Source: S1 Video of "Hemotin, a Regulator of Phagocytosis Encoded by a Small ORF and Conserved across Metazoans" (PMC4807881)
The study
The authors compare wild-type hemocytes (fly macrophages) with hemocytes lacking hemotin, and ask whether the gene affects how these cells take up and process material.

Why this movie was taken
It is the wild-type control of a pair; the other movie shows a hemotin mutant cell. A live primary hemocyte, taken from the fly and kept in ex vivo culture, is given heat-killed E. coli particles. Grey is bright field, showing the cell outline. Green is FYVE-GFP (He-Gal4 driver), which binds the lipid PI(3)P and marks early endosomes. Red is pHrodo on the bacterial particles, a pH-sensitive dye that fluoresces more brightly in acidic surroundings and only faintly outside them. Single panel, confocal microscope. The methods give one short Z-stack (0.5 µm steps) every 90 to 120 s for 90 min; the exact interval for this file is not stated, and no clock or scale bar is given.

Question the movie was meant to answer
In a normal hemocyte, what happens over time to the red signal of bacterial particles and to the green FYVE signal around them?

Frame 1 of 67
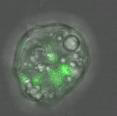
This hemocyte, a fly macrophage, clears bacteria by engulfing them into phagosomes. In macrophages generally, the class III PI3-kinase Vps34 makes PI(3)P on the young phagosome, which recruits proteins with FYVE domains that drive early endosome fusion. PI(3)P is then turned over as the compartment gains late-endosomal identity, proton pumps acidify it, and lysosomal enzymes digest the cargo. The two reporters follow these steps: FYVE-GFP marks PI(3)P membranes, and pHrodo on the dead E. coli brightens as its surroundings acidify. This wild-type cell sets the normal order and pace against which loss of hemotin can be judged.

The cell already holds a substantial early endosomal system but no detectable acidified cargo. FYVE-GFP gathers in several patches, the strongest in the half of the cell away from the large vacuole, and they look more like clustered endosomes than resolved single rings. pHrodo does not rise above the compression noise anywhere in the cell, and no fluorescent particle is seen at its surface. The large round vacuole carries no obvious FYVE-GFP, so it is probably not an early endosome. The many refractile granules cannot be identified as bacteria from bright field alone.

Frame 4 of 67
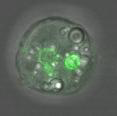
The hemocyte appears to be gathering its PI(3)P-rich membrane into one large early compartment. The brightest FYVE-GFP patch and its diffuse neighbour first become a two-lobed body, then a single rounded one about a fifth of the cell's width, now with a brighter, uneven rim. Rab5-driven tethering and homotypic fusion, with FYVE proteins such as EEA1 or Rabenosyn-5 as bridges, would produce this within a few minutes. Tightly packed endosomes moving into the focal plane could look similar, so fusion is probable rather than proven. A fainter FYVE-GFP outline near the cell centre may be a second, PI(3)P-poorer compartment.

pHrodo remains undetectable. The large compartment therefore either has not acidified much or holds little or no bacterial cargo; pHrodo alone cannot separate these. The cell has also become rounder, and its large vacuole still lacks obvious FYVE-GFP.

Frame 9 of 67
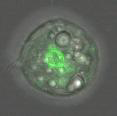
The hemocyte is bringing its two main PI(3)P-positive compartments together near the cell centre, probably by docking and then fusion. The bright peripheral compartment and the fainter central one first close the gap and touch, then form a continuous elongated FYVE-GFP body. This resolves into one dominant ring about a quarter of the cell's width, with a dimmer interior and a diffuse patch alongside. The central compartment's rim brightens as contact begins, so it may be gaining PI(3)P through local Vps34 activity or delivery from incoming endosomes. Inward movement would fit dynein-driven transport, but the vacuoles shift too, so cell rolling or a focus change could contribute, and overlap in depth could mimic part of the merger.

The ring suggests FYVE-GFP on the membrane around a lumen, as expected of a large early endosome or phagosome. No pHrodo is detectable inside or beside it (the slight tint at the end of this interval covers the whole frame), so this compartment grows without measurable acidification of bacterial cargo.

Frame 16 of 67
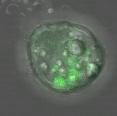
The hemocyte does not keep its PI(3)P in one large early compartment; it redistributes it among several smaller ones. The FYVE-GFP ring persists briefly, then its rim dims while the patch beside it brightens. The ring is then lost, leaving an elongated mass that resolves into two compact bodies and finally into separate, mostly weaker clusters nearer the cell margin. Fission and tubular recycling could divide the membrane this way, while PI(3)P turnover by Fab1/PIKfyve or myotubularin phosphatases could dim the rim. The cell is also reshaping and its vacuoles shift and change focus, so rotation may have carried the ring out of the imaged depth.

pHrodo remains undetectable throughout, so loss of the ring cannot be read as maturation of bacterial cargo into an acidic phagosome. The earlier merger now looks less secure: the compartments may have been only docked or overlapping, or fused transiently.

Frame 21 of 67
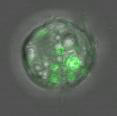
The hemocyte rebuilds a dominant PI(3)P-rich compartment, so the earlier dispersal was not a lasting exit from the early endosomal stage. The scattered FYVE-GFP bodies first give way to a loose cluster of puncta, which condenses into a compact body, then becomes elongated and two-lobed, and finally a bright rounded body beneath the large vacuole. Repeated docking and fusion, with renewed Vps34 activity, would explain this. Because the cell keeps reshaping, movement into the imaged depth could contribute. Several weaker FYVE-GFP bodies remain, so consolidation is incomplete.

FYVE-GFP also overlaps the large vacuole for a short time, then leaves it largely unlabelled, with a small body nearby. This could be a brief endosome contact or overlap in depth, and does not establish the vacuole as an early endosome. The cell surface extends irregular protrusions before rounding again, probably actin-driven ruffling, but no particle capture is resolved. pHrodo still shows no sustained rise, so no acidification of bacterial cargo is evident.

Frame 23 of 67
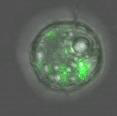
The hemocyte keeps concentrating PI(3)P membrane in its dominant early compartment. The bright rounded FYVE-GFP body first becomes continuous with the dimmer patch on its marginal side, then forms one elongated, brighter mass with no resolved lumen. Docking and fusion of neighbouring endosomes, probably with continued PI(3)P synthesis by Vps34, would explain this, although tightly clustered endosomes would look the same at this resolution. The small body beside the large vacuole loses its distinct outline and the second patch, along the same margin, becomes weaker and more granular. Their membrane may have joined the main mass, lost PI(3)P or left the imaged depth; no transfer is resolved.

The large vacuole comes back into sharp focus and still has no FYVE-GFP rim, which supports its not being an early endosome. pHrodo stays undetectable at the main compartment, so no acidification of bacterial cargo accompanies this concentration of PI(3)P.

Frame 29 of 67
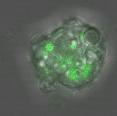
The hemocyte again spreads its PI(3)P over several early compartments, so the dominant mass was another temporary gathering. That mass first compacts into a rounded body, then dims and loosens into granular clusters that settle as two bodies near the same margin. Fission, separation of docked endosomes or PI(3)P turnover could each explain this.

Across the cell, a weak FYVE-GFP patch strengthens over several frames into a compact body with a slightly darker centre, suggesting a small PI(3)P-ringed endosome or phagosome. It probably gains PI(3)P through local Vps34 activity or endosome fusion. A second small body appears on a refractile granule near the cell centre, too recently to judge.

The cell surface changes from smooth and round to ruffled and lobed, probably through actin-driven protrusion that could sample particles, though no capture is resolved. This reshaping also shifts the large vacuole and its focus, so some FYVE-GFP changes may reflect depth. Neither small body carries detectable pHrodo, so they are as likely to be empty endosomes or macropinosomes as phagosomes.

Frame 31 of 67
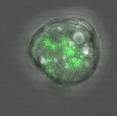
The hemocyte's early endosomal system stays active and keeps rearranging, now with its PI(3)P-rich membranes clustered closer to the cell centre. The small body across the cell first sharpens into a distinct FYVE-GFP ring, supporting the earlier reading of a PI(3)P-bounded lumen, but by the next frame a granular band reaching toward the central cluster has replaced it. The ring could have fragmented, tubulated or docked with neighbours, or simply left the imaged depth; one frame step cannot decide. The two marginal bodies give way to a dimmer central column of patches, which then brightens into two adjoining masses, probably through endosome clustering with some renewed PI(3)P.

The cell also withdraws its ruffles and rounds up, probably as cortical actin reorganises, and the large vacuole changes focus while lacking a FYVE-GFP rim, so depth shifts likely contribute. pHrodo remains undetectable, so the ring's brief appearance involved no measurable acidification of bacterial cargo.

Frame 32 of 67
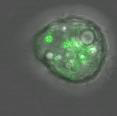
The hemocyte probably still has the small PI(3)P-bounded compartment that seemed to vanish a frame ago. Where the granular FYVE-GFP band lay, in the half of the cell away from the large vacuole, a compact round body is back, bright and mottled but without a clear lumen. So quick a return makes the fragmentation considered earlier less likely. The compartment more probably moved out of focus or briefly clustered with neighbours, although rapid re-fusion remains possible.

The central early endosomes do the opposite: the two adjoining masses loosen into a broad, granular FYVE-GFP zone beside the large vacuole, with a small bright spot nearby. Endosomes undocking and dispersing would explain this, as would some PI(3)P turnover releasing FYVE-GFP to the cytosol. The large vacuole and refractile granules also shift and change focus, so depth contributes. The vacuole still lacks a FYVE-GFP rim, and no clear pHrodo signal accompanies the round body, so it shows no detectable acidified bacterial cargo.

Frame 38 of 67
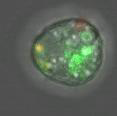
The hemocyte is now capturing bacteria and beginning to process them, giving the first sustained pHrodo signal. A faintly fluorescent particle touches the margin away from the large vacuole. A spot carrying both pHrodo and FYVE-GFP then appears just inside and brightens in both signals over three frame steps, as expected of a new phagosome that is gaining PI(3)P while it starts to acidify. Further along this margin, the cell tapers toward a dim clump, probably by actin-driven engulfment. The clump then disappears from outside and a second double-labelled patch appears within. A third clump arrives near the large vacuole and now overlaps the cell edge without FYVE-GFP, so it is probably bound or only just entering.

The small round FYVE-GFP compartment becomes a dimmer ring and disappears without pHrodo. The first double-labelled spot appears two frames later about one ring-width away, so the ring may have given its membrane to the new phagosome, but it could equally have left focus; no transfer is resolved. Other endosomes regroup below the large vacuole, which intermittently shows FYVE-GFP, so its exclusion from the early endosomal system is less certain. The earlier lack of pHrodo now looks more like scarce cargo than slow acidification.

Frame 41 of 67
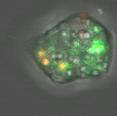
The hemocyte now carries several captured bacterial particles forward together. The two double-labelled spots along the margin away from the large vacuole become three. Two sit side by side at the margin; the third shifts inward and brightens in pHrodo and FYVE-GFP together, each by about 60% over the interval, so it is acidifying while its membrane is still gaining PI(3)P or early endosomes. The marginal neighbour nearer to it more than doubles its pHrodo while its FYVE-GFP rises less, so acidification there outpaces PI(3)P gain, but PI(3)P has not been lost. Proton pumping by the V-ATPase would explain the brightening, though focus could contribute.

The dim clump near the large vacuole appears to be only partly taken up. Faint pHrodo extends inward among refractile granules while some remains at the cell's outer edge, without a FYVE-GFP ring, so overlap in depth is still possible.

Early endosomes without pHrodo regroup: the granular lobe disperses as its neighbour grows. The large vacuole's FYVE-GFP ring dims and is lost from view as the cell turns angular, so focus may explain this.

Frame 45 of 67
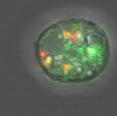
The hemocyte now moves at least one bacterial phagosome past its PI(3)P-rich stage. Of the marginal pair, the one farther from the inner phagosome first shifts slightly from mixed signal toward pHrodo, then within one frame step drops to about a third of its FYVE-GFP while its pHrodo holds, and stays so. PI(3)P turnover by a myotubularin or Fab1/PIKfyve, alongside V-ATPase acidification, would explain this. Its neighbour still carries both signals at full strength. The third, inner phagosome also shifts toward pHrodo but keeps some FYVE-GFP, so the phagosomes mature individually.

The particle near the large vacuole is now probably internalised. Its pHrodo draws in from the edge, condenses and brightens about threefold, and FYVE-GFP appears around it, though coarse colour compression blurs any rim. This fits PI(3)P arriving as acidification starts.

The brightest early endosomal mass, without pHrodo, shrinks and becomes more diffuse as the cell rounds up; the large vacuole, briefly in focus, has no clear FYVE-GFP rim.

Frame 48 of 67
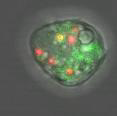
The hemocyte moves more of its bacterial phagosomes past the PI(3)P stage, each at its own pace. Beside the marginal phagosome that has already matured, its neighbour loses about two thirds of its FYVE-GFP within one frame step, keeps pHrodo, and then shifts inward. The inner phagosome changes more gradually, with pHrodo increasingly dominating the remaining FYVE-GFP. In worm phagosomes the myotubularin MTM-1 removes PI(3)P made by the class II kinase PIKI-1 and Vps34, and maturation stalls if it cannot [PMC3260314]. The fly relative Mtm could act in the same way here while the V-ATPase acidifies the lumen, though neither reporter identifies the enzyme.

Near the large vacuole, the cargo described earlier as one particle is at least two phagosomes. One gains FYVE-GFP and keeps strong pHrodo, so acidification can begin while PI(3)P is still abundant. The other passes from mixed signal to mostly pHrodo. A fainter pHrodo spot appears nearer the margin.

The early endosomal mass stays bright without pHrodo, so FYVE-GFP is lost selectively from phagosomes rather than bleaching throughout the cell. The large vacuole, back in focus, has no clear FYVE-GFP rim.

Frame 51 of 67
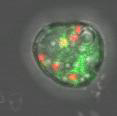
The hemocyte now holds most of its bacterial phagosomes in an acidic, PI(3)P-poor state, while one still lags. The two matured phagosomes by the margin away from the large vacuole keep pHrodo with little FYVE-GFP, so their PI(3)P loss lasts rather than flickers. Beside the large vacuole, the faint spot near the cell edge brightens into a third compact pHrodo body without clear FYVE-GFP, probably through continued V-ATPase acidification, though focus may add to it. Its double-labelled neighbour briefly leans toward pHrodo, then shows strong FYVE-GFP again, so PI(3)P has not yet been cleared there.

The early endosomal mass extends from below the large vacuole toward the inner phagosome as a dense FYVE-GFP band. That phagosome stays mostly pHrodo-positive, so closeness alone does not visibly restore its PI(3)P; no fusion is resolved. The cell rounds, then its margin indents beside outside particles lacking clear pHrodo. This may be a new contact, but their identity and any uptake are unresolved.

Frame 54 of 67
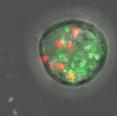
The hemocyte now clears PI(3)P from its lagging phagosome. Near the large vacuole, the strongly double-labelled body falls to about a third of its FYVE-GFP over two frame steps while pHrodo comes to dominate, leaving only a small FYVE-GFP cap one step later. The cap may be a last PI(3)P domain or a docked endosome. This decline is somewhat slower than the one-step losses seen in the marginal pair, consistent with turnover by Mtm or Fab1/PIKfyve running separately on each phagosome. An acidic neighbour moves inward beside it, then the two remain distinct, so no fusion is shown.

The inner phagosome swings back toward mixed signal, with FYVE-GFP around it in the last two frames. Overlap with adjacent endosomes is likely, but the earlier claim that closeness does not restore its PI(3)P is now less secure.

A small, dim pHrodo body also becomes visible along the margin between the two phagosomes that matured there; it may be a late-acidifying particle or one that has moved into focus. Meanwhile the dense early endosomal band loosens into puncta spread through the cell, still without pHrodo. The cell rounds up and the outside particles leave its margin without visible uptake.

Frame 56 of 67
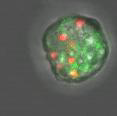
The hemocyte keeps most of its cargo in acidic, PI(3)P-poor phagosomes, but one that had already matured now meets PI(3)P membrane again. The second of the marginal pair, low in FYVE-GFP for several frames, moves inward among early endosomes, becomes mixed, and then leans back toward pHrodo without returning to its former low level. Docking or overlap of early endosomes could explain this, and so could renewed PI(3)P on the phagosome itself.

The phagosome with the small FYVE-GFP cap stays compact and strongly pHrodo-positive, with only a pale trace of cap left, so its PI(3)P loss is holding. Its acidic neighbour instead dims and spreads into speckled pHrodo mixed with FYVE-GFP. Leaving the imaged depth is the likeliest reason, although fragmentation or cargo digestion is possible; rapid neutralisation is not shown. The phagosome closer to the opposite edge from the vacuole-side group fluctuates but still carries both signals, so it has not clearly lost PI(3)P or its endosomal contacts.

The cell then changes from round to angular and indents near a pHrodo-positive body, probably through cortical actin contraction. That body now lies inside the edge, but this reshaping alone could explain its apparent inward move.

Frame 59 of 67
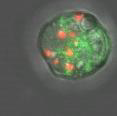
The hemocyte's most strongly double-labelled phagosome, at the edge opposite the vacuole-side group, now shifts toward the acidic, PI(3)P-poor state. Its mixed signal holds for one frame step, then its FYVE-GFP halves over the next two while pHrodo stays high, leaving FYVE-GFP mainly as a patch on its outer side. Phosphatase turnover of PI(3)P would explain this, as would separation from an attached endosome.

The phagosome that had moved inward does the reverse: it turns more mixed within one frame step and stays so, with a bright FYVE-GFP body beside it for part of that time. Early endosomes docking or overlapping in depth could add this signal. Renewed PI(3)P is a real alternative, because worm phagosomes carry a second, weaker PI(3)P wave about 10 min after the first fades [PMC3260314].

The speckled acidic phagosome re-forms as a compact pHrodo body beside its capped neighbour, which supports a focus change and weakens fragmentation or digestion. The cell margin smooths out and the indentation is lost, yet the body beside it stays inside the edge, so it is probably internalised.

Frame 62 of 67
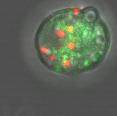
The hemocyte keeps most of its cargo acidic, but several acidic phagosomes now carry or regain FYVE-GFP. Beside the capped phagosome, the one that had just re-formed gains FYVE-GFP steadily over three frame steps, nearly threefold, from mostly pHrodo to strongly mixed, while its neighbour stays pHrodo-dominated. pHrodo does not fall during this gain, so the lumen stays acidic and this is no return to a neutral early compartment. Early endosomes docking or overlapping in depth, or renewed PI(3)P on that phagosome, would each fit. A small, dim phagosome near the margin does the opposite, passing from pale mixed signal to pHrodo alone, as local PI(3)P turnover or a passing endosome would produce.

At the edge opposite the vacuole-side group, FYVE-GFP now lies mainly on the phagosome's inner side. This favours a mobile neighbouring endosome over a fixed PI(3)P domain, although rotation could contribute. Early endosomes elsewhere spread from a denser central cluster into granules.

The cell rounds again, while a vacuole without a clear FYVE-GFP rim bulges outward, perhaps pushed by cortical contraction; no expulsion is seen.

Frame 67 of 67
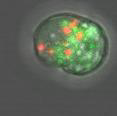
The hemocyte ends the movie with all its resolved bacterial cargo acidic, but not all of it PI(3)P-poor. The strongly mixed phagosome beside the capped one loses about half its FYVE-GFP over three frame steps and then holds an intermediate level, so its gain was partly transient; a docked endosome that moved off or a brief renewal of PI(3)P would fit. The phagosome at the opposite edge fluctuates, then finishes mostly pHrodo, consistent with PI(3)P turnover or separation from its neighbour.

The phagosome that had earlier moved inward instead becomes more mixed and stays so, shifting together with a dense FYVE-GFP cluster. Endosome contact and renewed PI(3)P both remain possible, and fusion is not resolved. A compact FYVE-GFP body also sits against the capped phagosome for about three frames while that phagosome stays pHrodo-dominated, so an adjoining endosome need not make a phagosome look mixed. By the last frame, a pHrodo body at the margin can no longer be separated from the formerly strongly mixed phagosome, probably because the cell turned.

The bulge flattens without expelling its vacuole, while the opposite margin folds into a cleft, probably through cortical actomyosin contraction. pHrodo persists in the cargo, which shows that the lumens stay acidic but does not report digestion.

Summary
Macrophages enclose bacteria in phagosomes. In general, class III PI3-kinase makes PI(3)P on the young phagosome, the V-ATPase acidifies it, and phosphatases or Fab1/PIKfyve then turn PI(3)P over. No clock is given; at the stated 90 to 120 s per frame, times from the start are rough.

In frames 1–32 (about the first 45–60 min), this hemocyte repeatedly gathers and disperses its FYVE-GFP-marked early endosomes with no detectable pHrodo, probably because it has little cargo. Particles reach its margin at frames 33–34, the first double-labelled spot appears inside at frame 35, and by frame 38 (about 55–75 min) two are present. In frames 43–44, one phagosome drops to about a third of its FYVE-GFP in one frame step and keeps pHrodo. Others follow separately through frames 46–54 (about 70–105 min), while FYVE-GFP summed over the cell does not fall, so bleaching cannot explain the loss. From frame 55, two cleared phagosomes regain FYVE-GFP while staying acidic. By frame 67 (about 100–130 min; the stated 90 min would mean about 82 s per frame), all resolved cargo is acidic and about half is clearly PI(3)P-poor. pHrodo does not report digestion.

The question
In this normal hemocyte, bacterial pHrodo appears, brightens inside the cell and persists. FYVE-GFP rises with it on young phagosomes, then falls on each of them. The two signals overlap first (frames 35–43), pHrodo comes to dominate (frames 44–54), and some phagosomes later carry intermediate FYVE-GFP (frames 55–67). The phagosome seen first loses FYVE-GFP 9 frame steps after it appears, roughly 12–18 min. That resembles the first PI(3)P wave of about 15 min on worm phagosomes [PMC3260314].

The movie answers partly. The order is clear, but the exact pace is not: focus shifts, cell rotation and coarse colour compression blur individual rims. In the paired hemotin mutant movie, also one cell, the brightest phagosome becomes double-labelled and still carries strong FYVE-GFP at the end, at least 18 frames later, and large FYVE-GFP masses accumulate. That fits hemotin being needed for timely PI(3)P loss, but several cells are required.

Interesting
1. Phagosomes in one cell mature individually: the marginal pair lose most FYVE-GFP within single frame steps (43–44 and 45–46), while a vacuole-side phagosome stays double-labelled until frame 51 and then takes two steps. PI(3)P turnover may be controlled locally, perhaps by cargo size or phosphatase recruitment. Confidence is moderate; test with faster 3D imaging of tagged Mtm and FYVE-GFP.

2. Two acidic phagosomes regain FYVE-GFP. One regains it about 9 frame steps after losing it and keeps it (frames 55–67); the other peaks at frame 62 and then falls by about half. This could be docked endosomes, overlap in depth, or a second PI(3)P wave like that on worm phagosomes, which begins about 10 min after the first ends [PMC3260314]. Confidence in the regain is moderate and in its cause low; test with Rab5 and Rab7 markers and a fluid dye preloaded into endosomes to detect content mixing.

3. Early endosomes form a few bright masses before and at first uptake (frames 23, 38), but FYVE-GFP is more evenly spread once cargo is acidic (frames 54, 67): the brightest tenth of the labelled area holds about 25% of the signal early and 20% late. Phagosome formation may draw on this membrane, or the cell may simply have changed shape. Confidence is low; test by measuring endosome volume in whole-cell stacks with and without bacteria.

